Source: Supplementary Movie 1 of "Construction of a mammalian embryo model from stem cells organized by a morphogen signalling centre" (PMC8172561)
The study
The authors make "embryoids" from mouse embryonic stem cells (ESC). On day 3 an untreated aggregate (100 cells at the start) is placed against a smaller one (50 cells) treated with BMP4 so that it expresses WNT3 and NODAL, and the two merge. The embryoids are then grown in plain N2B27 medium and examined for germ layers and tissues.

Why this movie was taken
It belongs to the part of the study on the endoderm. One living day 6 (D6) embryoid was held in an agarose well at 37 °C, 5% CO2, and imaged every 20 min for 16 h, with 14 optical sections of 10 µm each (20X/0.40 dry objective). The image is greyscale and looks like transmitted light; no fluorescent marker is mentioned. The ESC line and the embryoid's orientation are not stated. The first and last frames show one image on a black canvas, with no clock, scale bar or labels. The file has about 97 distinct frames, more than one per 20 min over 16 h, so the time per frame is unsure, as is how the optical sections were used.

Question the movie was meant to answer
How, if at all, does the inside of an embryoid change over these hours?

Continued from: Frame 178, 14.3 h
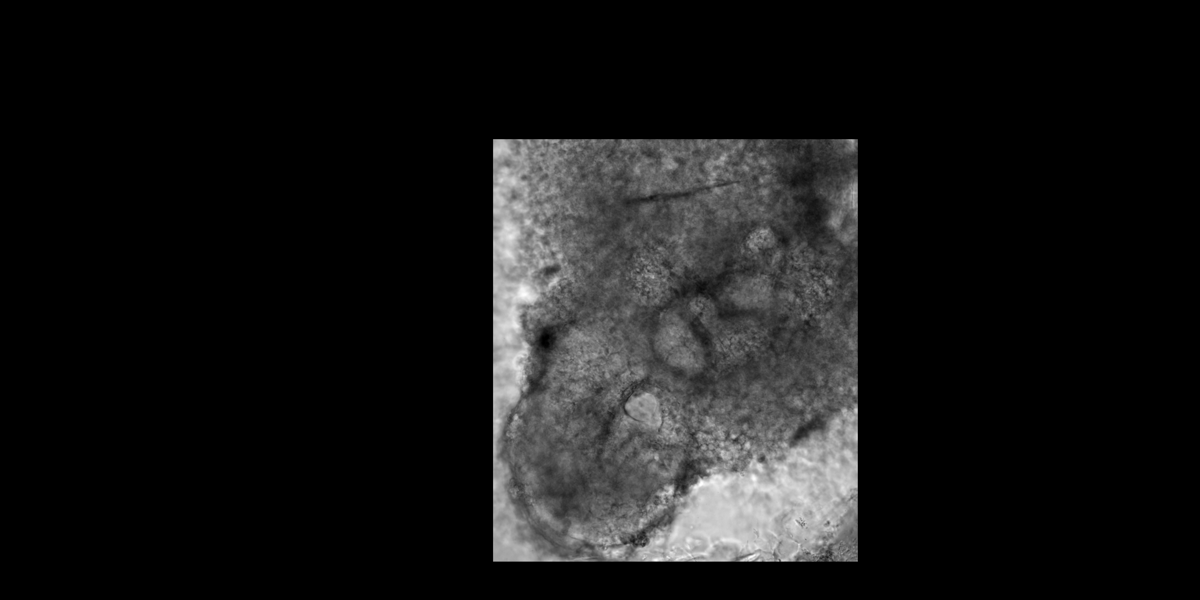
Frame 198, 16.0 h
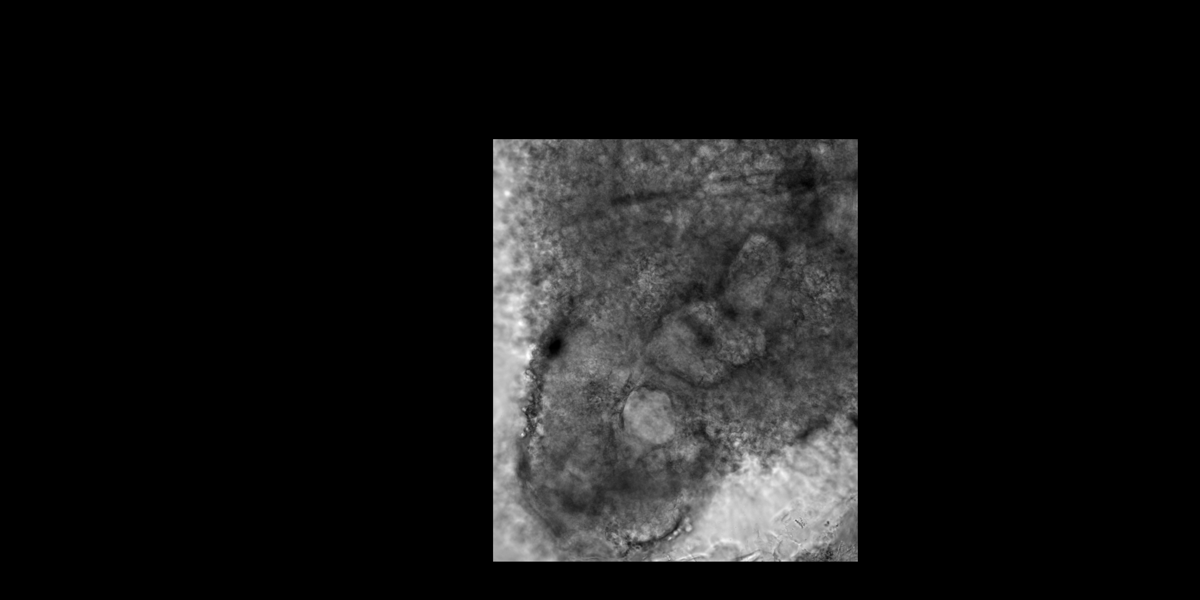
The embryoid's clearest cavity keeps inflating. The pocket near the waist more than doubles in visible area, growing steadily and changing from a pointed shape to a nearly round one with a crisp outline. Fluid pumped in under pressure would round a sealed, epithelium-lined lumen this way, and such steady growth is hard to explain by focus alone. A smaller round space appears beside it from about 14.9 h but is faint by 16.0 h.

In mid-body, the fused compartment and the granular tissue beside it come to share one dark, lobed border from about 15.2 h. Closer to the well wall, the granular patch and its pale neighbour become one elongated oval. The three spaces now lie in a rough row, as interconnecting segments of a tube might, but dark tissue still separates them, and neither a lining nor endoderm identity is shown.

Outside, the granular bulge above the waist flattens, and refractile cells collect along that flank, probably shed or dying.

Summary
A day 6 embryoid consists of stem cell descendants patterned by WNT3 and NODAL from one founding aggregate. In the embryo, such signals drive gastrulation and help specify endoderm, whose cells form an epithelium. Epithelial cells can open a lumen by polarising around a shared apical surface and moving ions and water into it.

At 0 h the embryoid is elongated and compact, with no resolved cavity. A waist forms from about 2.8 h, and a pale oval opens in the dense half by about 4 h. It persists, enlarges between 6.8 and 8.5 h, then softens until about 11 h. From 6-7 h radial streaks, probably migrating cells, fan out from both flanks. They fill much of the surrounding medium by 12 h, while the tissue covers more of the field and its core becomes more transparent, so the embryoid seems to attach, spread and flatten. From 11 to 14 h several pale areas sharpen into compartments and two appear to merge. From 12.7 h a pocket near the waist enlarges into a round, crisp cavity by 16 h, probably by fluid accumulation. Times are approximate.

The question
The movie answers partly. The inside does change: compact tissue at 0 and 2.2 h gives way to a pale oval at 4.8-8.5 h, several small areas at 10.3 h, and three bounded compartments in a rough row at 16.0 h. Thinning during spreading could reveal spaces that already existed, so their first appearance is weak evidence for new lumens. The waist pocket is the strongest evidence: it rounds up and grows about 2.3-fold from 14.3 to 16.0 h, after the core has largely stopped clearing. The row suggests a segmented or tube-like system, but dark tissue still separates the spaces. Nothing identifies a lining epithelium or endoderm.

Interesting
First, the spaces appear separately and two seem to join. A tube might form by lumen coalescence, as in the zebrafish hepatopancreatic duct, where several small lumens become one (PMC6864101), rather than by folding like the mouse gut. Confidence is low to moderate, because overlap in depth could mimic fusion. Light-sheet imaging with a membrane reporter, plus dye injected into one space, would test continuity.

Second, the waist pocket looks clear while the other spaces look granular. They may differ in contents or lining. Confidence is low, since tissue above or below could add texture. Sections stained for SOX17, FOXA2, E-cadherin, ZO-1 and cleaved caspase-3 would help. Ouabain would test pumping only with a leak control, because it may also affect tight junctions through SRC signalling (PMC3162003).

Third, outward spreading starts on the flanks of the dense half while the free end keeps a smooth rim until about 10 h. Regional differences in migratory or adhesive cells could explain this. Confidence is moderate for the spreading, low for the cause. A day 8 embryoid filmed by the same authors has a clean outline with no such fringe, so the response may depend on contact with the well. Labelling the BMP4-treated cells, staining for mesoderm and E-cadherin, and filming in a non-adhesive well would test it.

